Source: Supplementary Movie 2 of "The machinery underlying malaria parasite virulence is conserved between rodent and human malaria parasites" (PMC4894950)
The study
Red blood cells infected with the human malaria parasite P. falciparum stick to blood vessel walls, and the P. falciparum proteins SBP1 and MAHRP1 are known to be needed for this. In P. falciparum, SBP1 sits at Maurer's clefts, structures the parasite makes in the red cell. The authors look for counterparts of these proteins in P. berghei, and test where they are and what they do.

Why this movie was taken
It is part of the basic description of the P. berghei protein, PbSBP1. Red blood cells infected with P. berghei expressing PbSBP1 fused to GFP are filmed live; green is PbSBP1-GFP. It is a single-panel, single-colour 2D time lapse; time-lapse imaging in the paper was done on a line-scanning confocal with a 63x objective, with contrast and brightness adjusted afterwards. There are 40 frames, about 0.5 s apart, with a printed clock from 0.00 to 19.79 s. The length of the scale bar is not stated. No cell outline or structure is labelled.

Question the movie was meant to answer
How is the PbSBP1-GFP signal distributed in infected red cells, and what, if anything, does it do over about 20 s?

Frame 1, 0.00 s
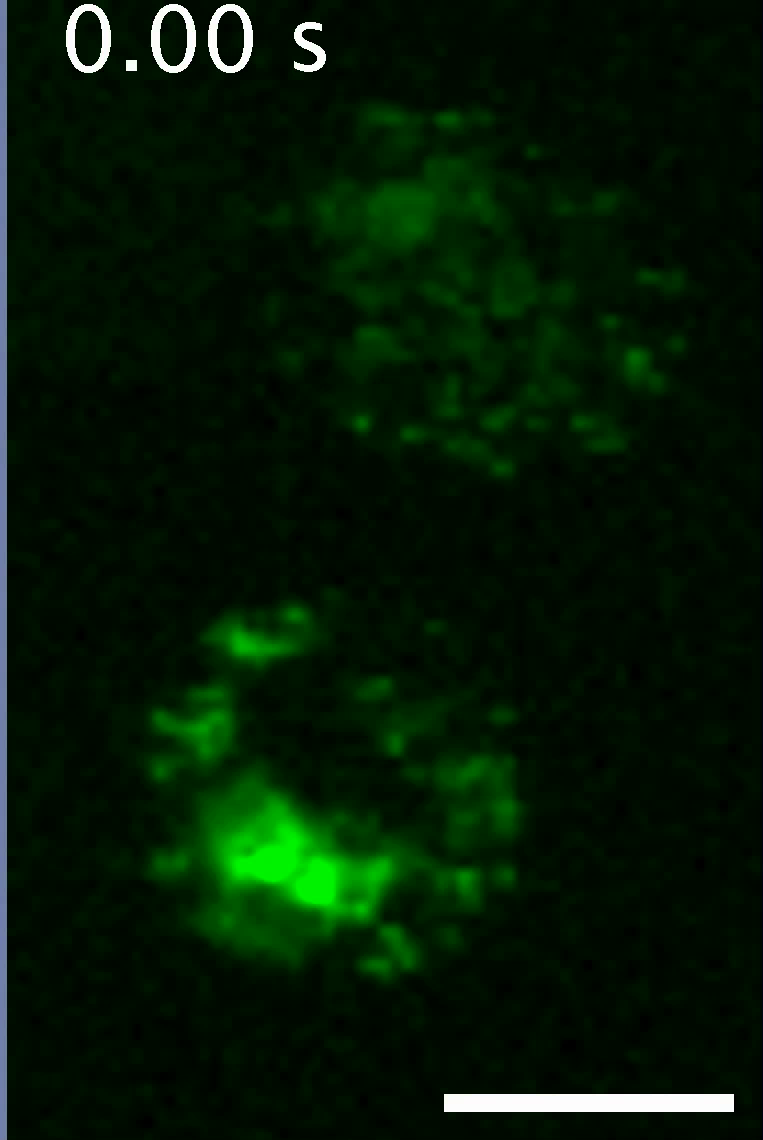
A mature red cell has no secretory pathway of its own, so a malaria parasite living in a vacuole inside it must build one. In P. falciparum, exported membrane proteins cross the vacuole membrane and reach Maurer's clefts, flattened membrane sacs where SBP1 sits and which help deliver the adhesion protein PfEMP1 to the red cell surface. P. berghei has no PfEMP1, yet its infected cells also sequester, notably through CD36, so the question is whether PbSBP1 marks comparable host-cell structures and whether these move or stay anchored.

Here PbSBP1-GFP is split between a concentrated pool and many separate foci, rather than spread evenly through the cell. In the lower cell an off-centre mass with two very bright cores is probably the parasite, with protein in its secretory pathway or at the vacuole. Around it, spots and short bars lie toward the cell periphery, as expected if the protein has been exported into the host cell. The dark area between could be red cell cytoplasm or an unlabelled part of the parasite. The upper cell carries weaker, smaller, widely scattered foci around a faint patch, perhaps reflecting lower expression, another stage or a different focal plane. One frame cannot show mobility, and without an outline, contact with the red cell membrane is unproven.

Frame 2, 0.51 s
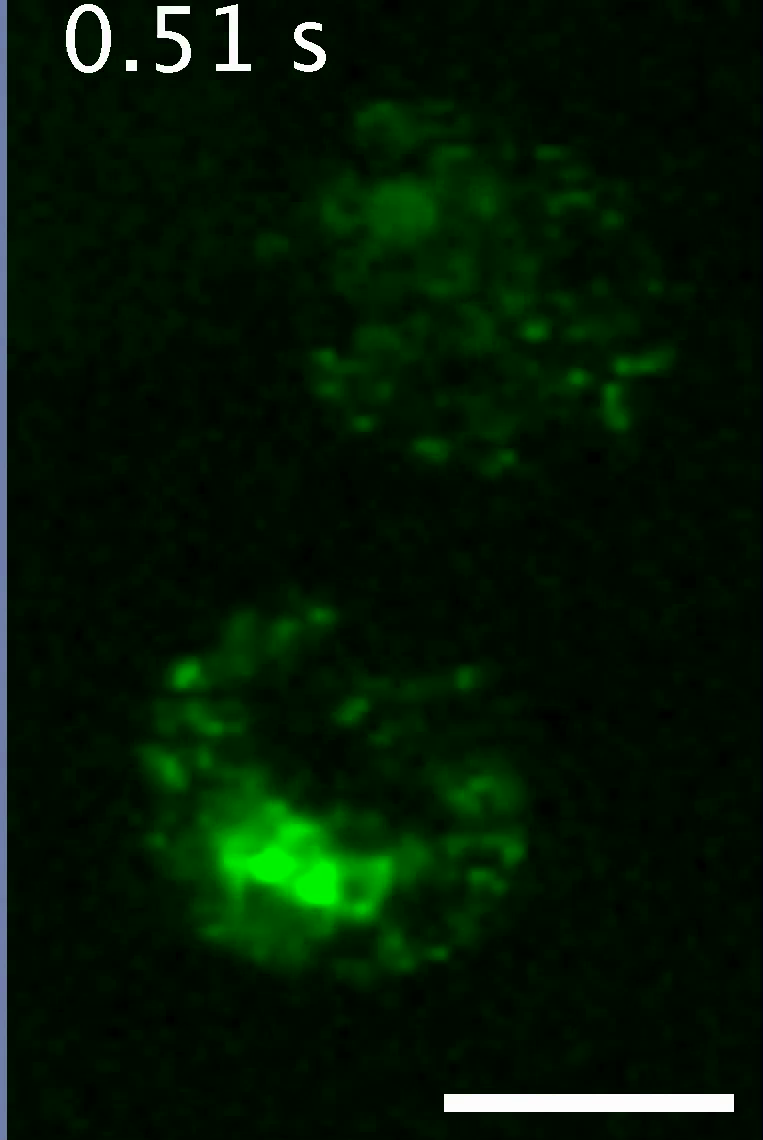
The PbSBP1-GFP foci in the host cell are mobile, while the parasite-associated pool stays put. Within half a second the foci around the lower cell have rearranged: the bright bar at its far edge has given way to weaker spots, a compact focus now lies beside it, and the clusters on both flanks have new shapes. The two bright cores have barely moved, so the whole cell did not simply shift or roll. The upper cell behaves alike, with scattered foci redistributed around a rounded patch that persists and is probably part of its parasite.

This speed fits small membrane structures jostled by thermal motion in the red cell cytosol, since mature red cells lack microtubule tracks. In P. falciparum, Maurer's clefts move in young stages and later become anchored; these foci do not look firmly anchored. Individual foci cannot be matched confidently, and some may have moved through the focal plane. The dark region remains largely free of foci, perhaps because the parasite body excludes them.

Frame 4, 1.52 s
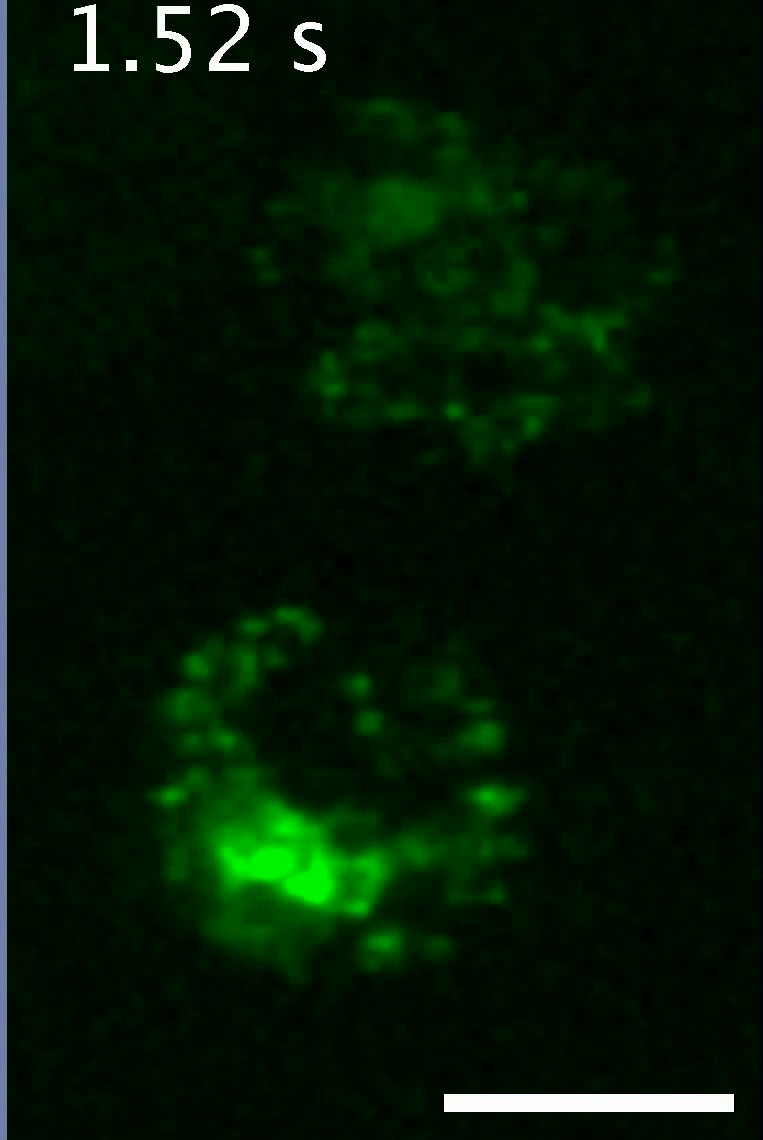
The PbSBP1-GFP foci rearrange so completely every half second that none can be followed from one frame to the next. The frames therefore show where these structures can go, not how each one travels; passive jostling remains my guess, and directed movement between frames is not excluded. In the lower cell, the foci along one flank regroup each time yet stay in the same curved band. The opposite flank fades to diffuse signal, then shows compact spots again, as expected if structures pass through the focal plane or cluster and separate briefly. A distinct focus now lies just beyond the parasite-associated pool, but nothing shows it budding from there; it could have drifted in. The pool itself keeps its shape.

Because foci this mobile should soon wander into open cytosol, the persistently dark area beside the pool is now more likely an obstacle, probably unlabelled parasite body, with most foci confined to the host cytosol between it and the red cell membrane. Two foci well inside the dark area may lie over, under or in a pocket of the parasite. In the upper cell, the foci also reshuffle while the rounded patch stays in place.

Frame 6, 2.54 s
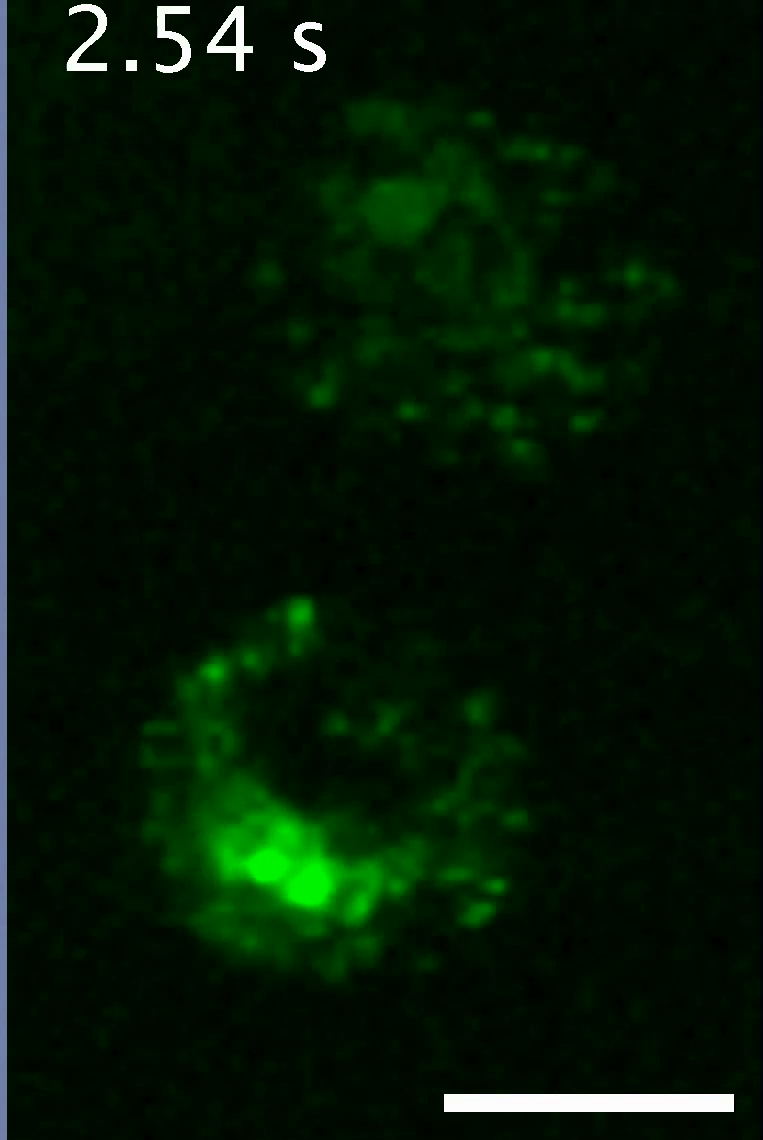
The PbSBP1-GFP structures keep jostling through the host cytosol, still without net direction. In the lower cell, the flank band thins into a row of spots ending in one bright focus. The focus just beyond the pool dims and is lost, while a small cluster brightens at the opposite flank; I cannot tell whether anything moved between the two. The pool's paired cores hold position, as does the upper cell's rounded patch, so cell drift cannot explain the rearrangement.

Some foci now appear as short parallel dashes, which may mean they moved while being scanned, so the bars noted at the start are not good evidence for flattened, cleft-like sacs.

Weak spots persist over the dark region for the whole second, changing arrangement. It is therefore not entirely free of foci: they may lie in thin cytosol above or below the parasite, or in a fold beside it. An unlabelled parasite body there remains likely but unproven.

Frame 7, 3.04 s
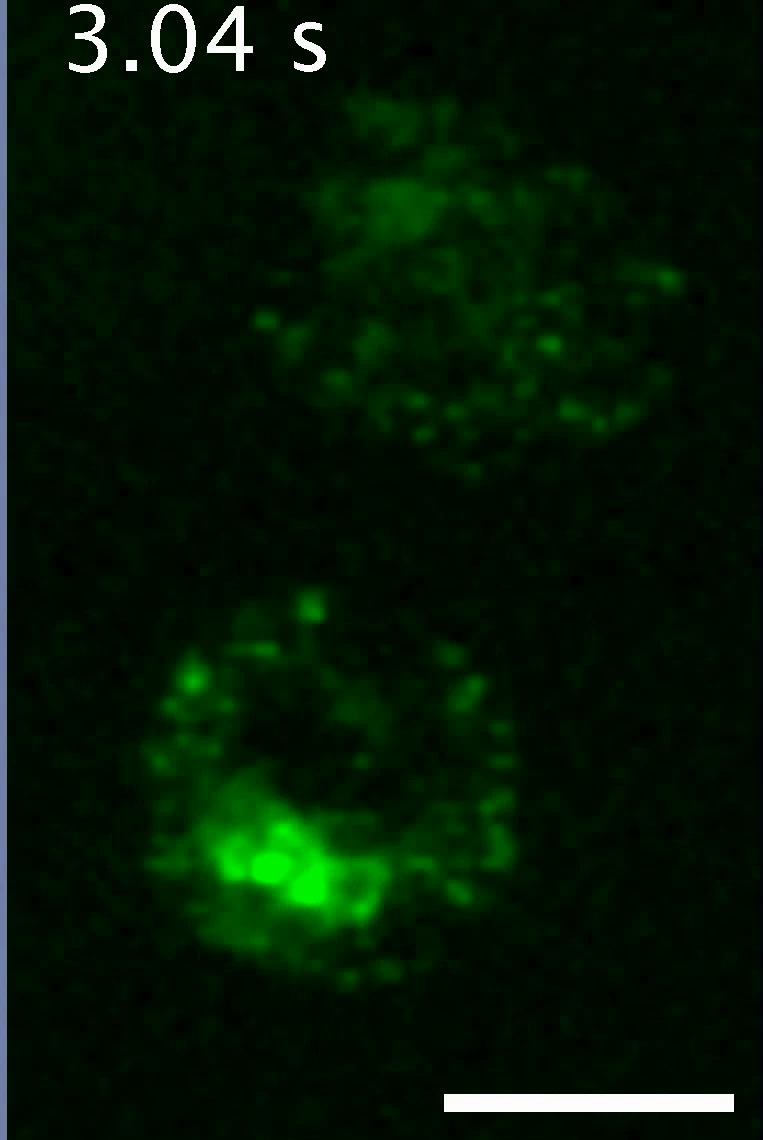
The PbSBP1-GFP foci now trace more of the lower cell's circumference, supporting the idea that they move within a peripheral layer of host cytosol around the parasite. On the flank away from the pool, scattered spots and streaks have given way to a curved row of separate foci, probably just beneath the red cell membrane. The row formed within half a second, so it shows where foci can go, not that they are anchored there.

The cluster over the dark region has faded to haze and one small spot, which fits mobile structures passing through thin cytosol above or below an unlabelled parasite body better than fixed parasite structures. One bright focus at the cell's edge lies almost where it was; it may be briefly tethered, or another may have replaced it.

The pool's cores hold still, while a loop of signal beside them is clearer, perhaps a membrane fold or neighbouring foci. In the upper cell, foci reshuffle around the persistent, now less sharply bounded patch.

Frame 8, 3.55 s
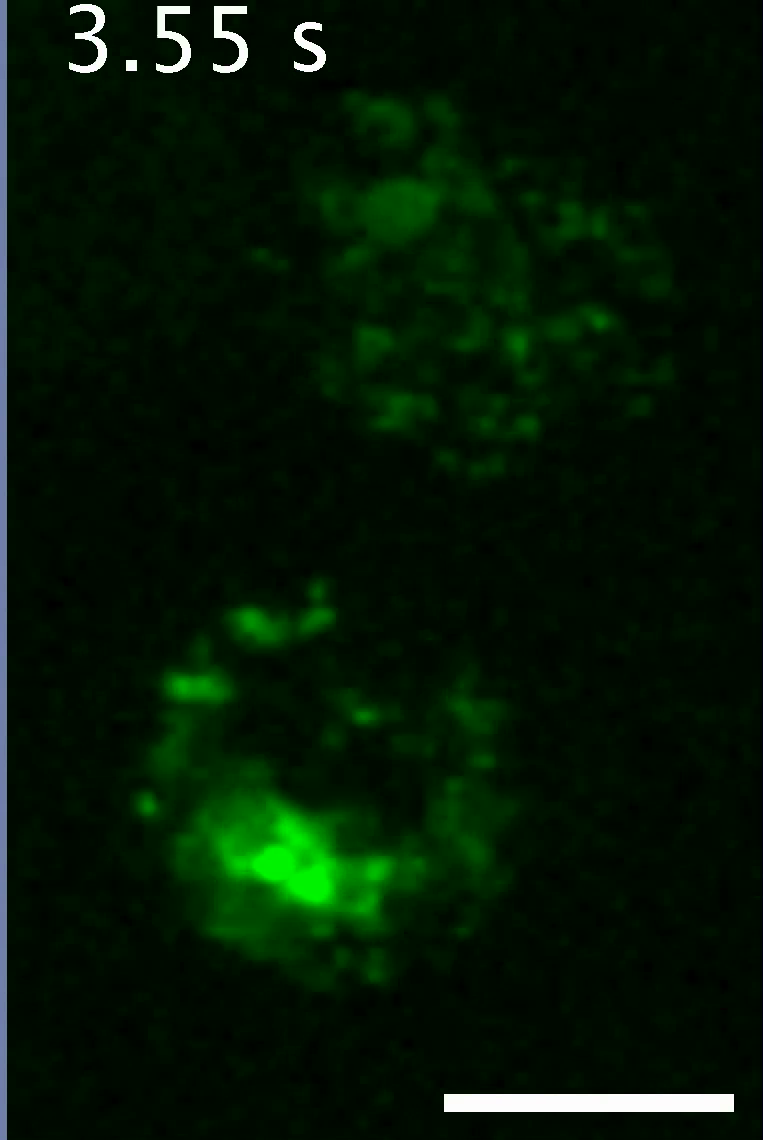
The PbSBP1-GFP foci do not hold the positions they reached half a second ago, so the peripheral row beneath the lower cell's membrane was a passing arrangement, not anchored structures. On that flank the row has dissolved into haze with a few spots, while on the opposite side separate foci have given way to a thick bar and a brighter cluster. Foci probably meet briefly by chance and separate, or cross the focal plane; fusion cannot be inferred. The edge focus I thought might be tethered has become a small spot and a short bar, which weakens that idea.

The loop beside the pool keeps its dim centre in the same place, although its outline is uneven and brightest at two points. It holds still with the paired cores while the foci around it scatter, so it probably belongs to the parasite or its vacuole rather than being neighbouring foci that happen to meet.

In the upper cell, the patch is again smooth and sharply rounded while foci reshuffle beyond it. Several weaker lobes beside the patch have also stayed put so far, so the patch is probably the brightest part of a larger parasite that carries PbSBP1-GFP in several places.

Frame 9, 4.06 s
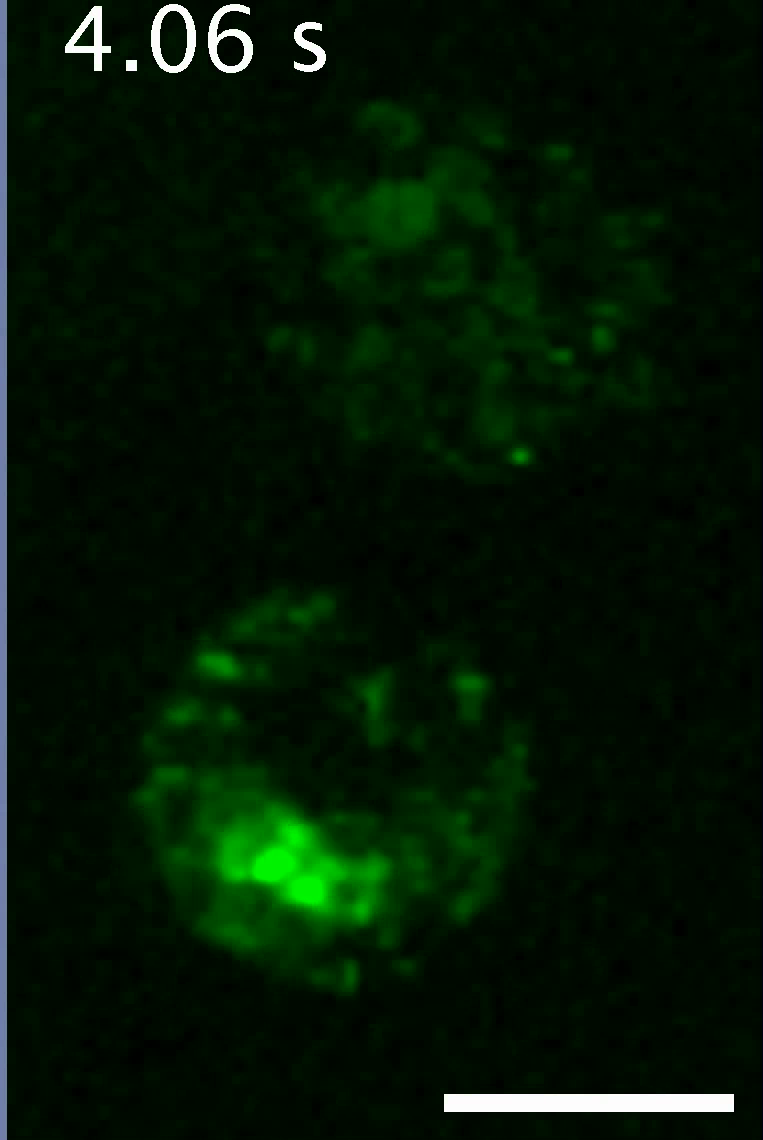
The PbSBP1-GFP foci have dispersed again, and together they now mark out most of a round host cell with the parasite-associated pool off-centre inside it. In the lower cell, the thick bar and brighter cluster of half a second ago are replaced by smaller, weaker spots along the same flank. Such brief groupings fit chance encounters or passage through the focal plane better than stable assemblies. The weak spot over the dark region is now a longer streak, and a similar one lies near the adjacent edge. These could be elongated membranes or foci moving during the scan.

The paired cores are still fixed, and the loop beside them again surrounds a small dim gap, as expected of a lasting part of the pool.

In the upper cell, most foci are fainter and one compact focus appears at the far edge, while the patch stays put but blurs, probably through a slight focus change.

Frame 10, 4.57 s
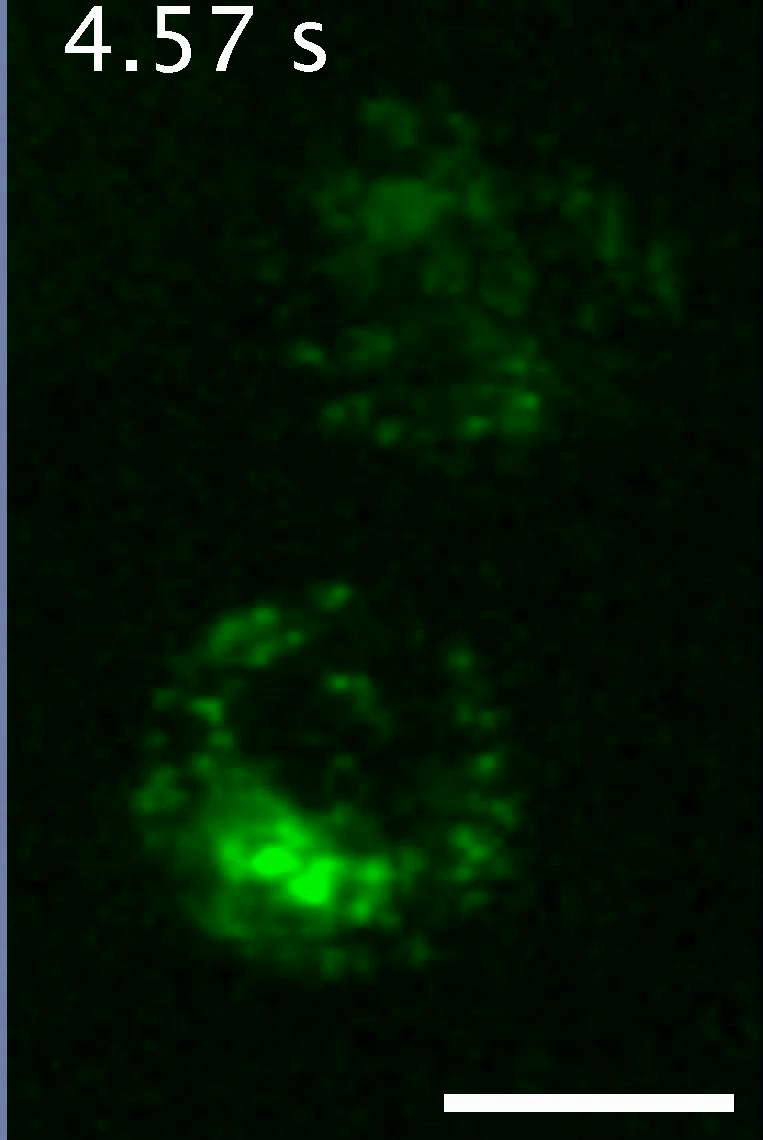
The PbSBP1-GFP foci keep returning to the same layer of host cytosol, even though no arrangement within it lasts. In the lower cell, the flank away from the pool has gone from haze to a row of separate foci, much as it did at 3.04 s. Mobile structures confined to a shell would refill it this way without being anchored. On the other flank, several foci now line the inner edge of the dark region, again suggesting a boundary there. The thin centre of a biconcave red cell could also keep foci out, but the zone that foci avoid is off-centre, merges with the pool and reaches the cell margin at one point. An unlabelled parasite body continuous with the pool fits that shape better. The streak over the dark region is now a spot with a faint curved tail, so it was not a rigid rod in a fixed orientation.

The paired cores remain in place, and the neighbouring loop still surrounds a small gap, supporting a lasting part of the pool. In the upper cell, the bright edge focus is gone and others have gathered nearby, while the patch stays put.

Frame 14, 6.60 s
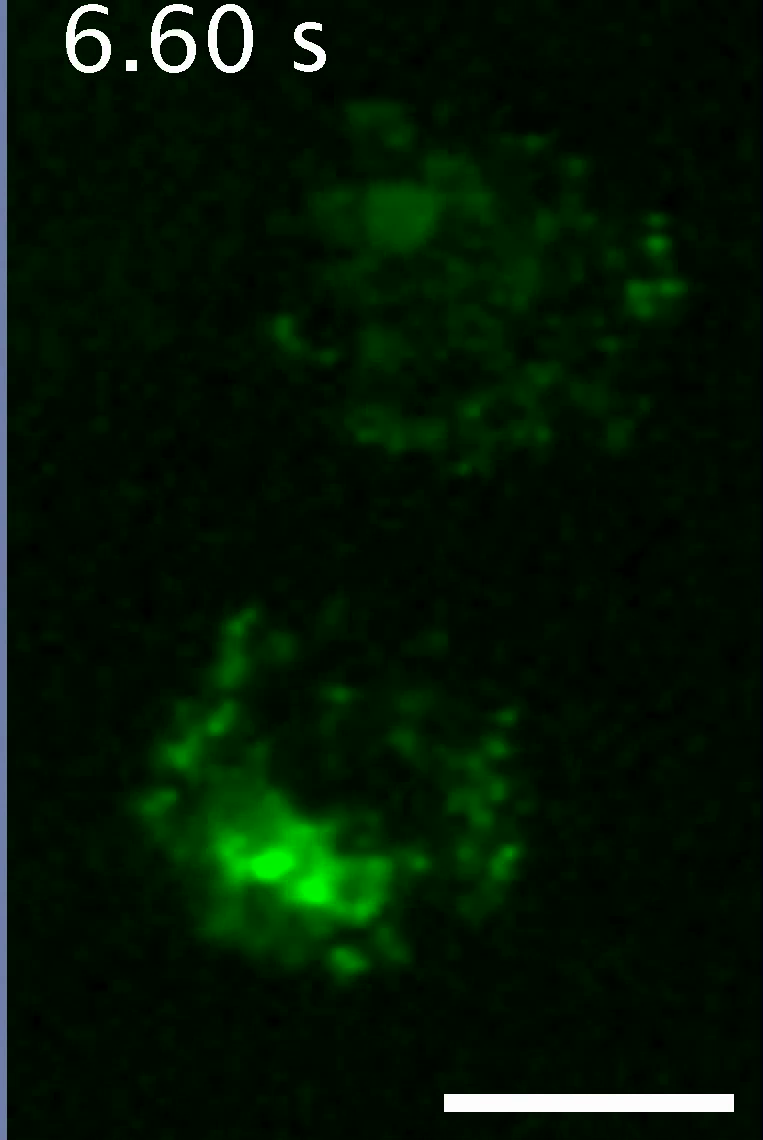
The host-cell foci keep wandering, while the small loop beside the lower cell's paired cores keeps its dim gap throughout these 2 s. It is probably a membrane-bound compartment or fold of the parasite or its vacuole, carrying PbSBP1-GFP around a poorly labelled interior.

Meanwhile the foci at this cell's far edge bunch, scatter, regroup as a bar, then largely vanish, while a chain forms along the adjacent flank. Some may have drifted along the shell, but matching them is unsafe.

Within the dark region, weak signal keeps reappearing in one bounded area while its shape changes from spot to bar to faint specks. Because the area is fixed but its contents are not, it is probably a pocket of host cytosol in which foci move, either enclosed by a curved parasite body or lying above or below it. Foci fixed to the parasite should have held their pattern, as the loop does.

In the upper cell, foci gather at one edge while the rounded patch stays put, so both cells keep a fixed pool alongside mobile foci.

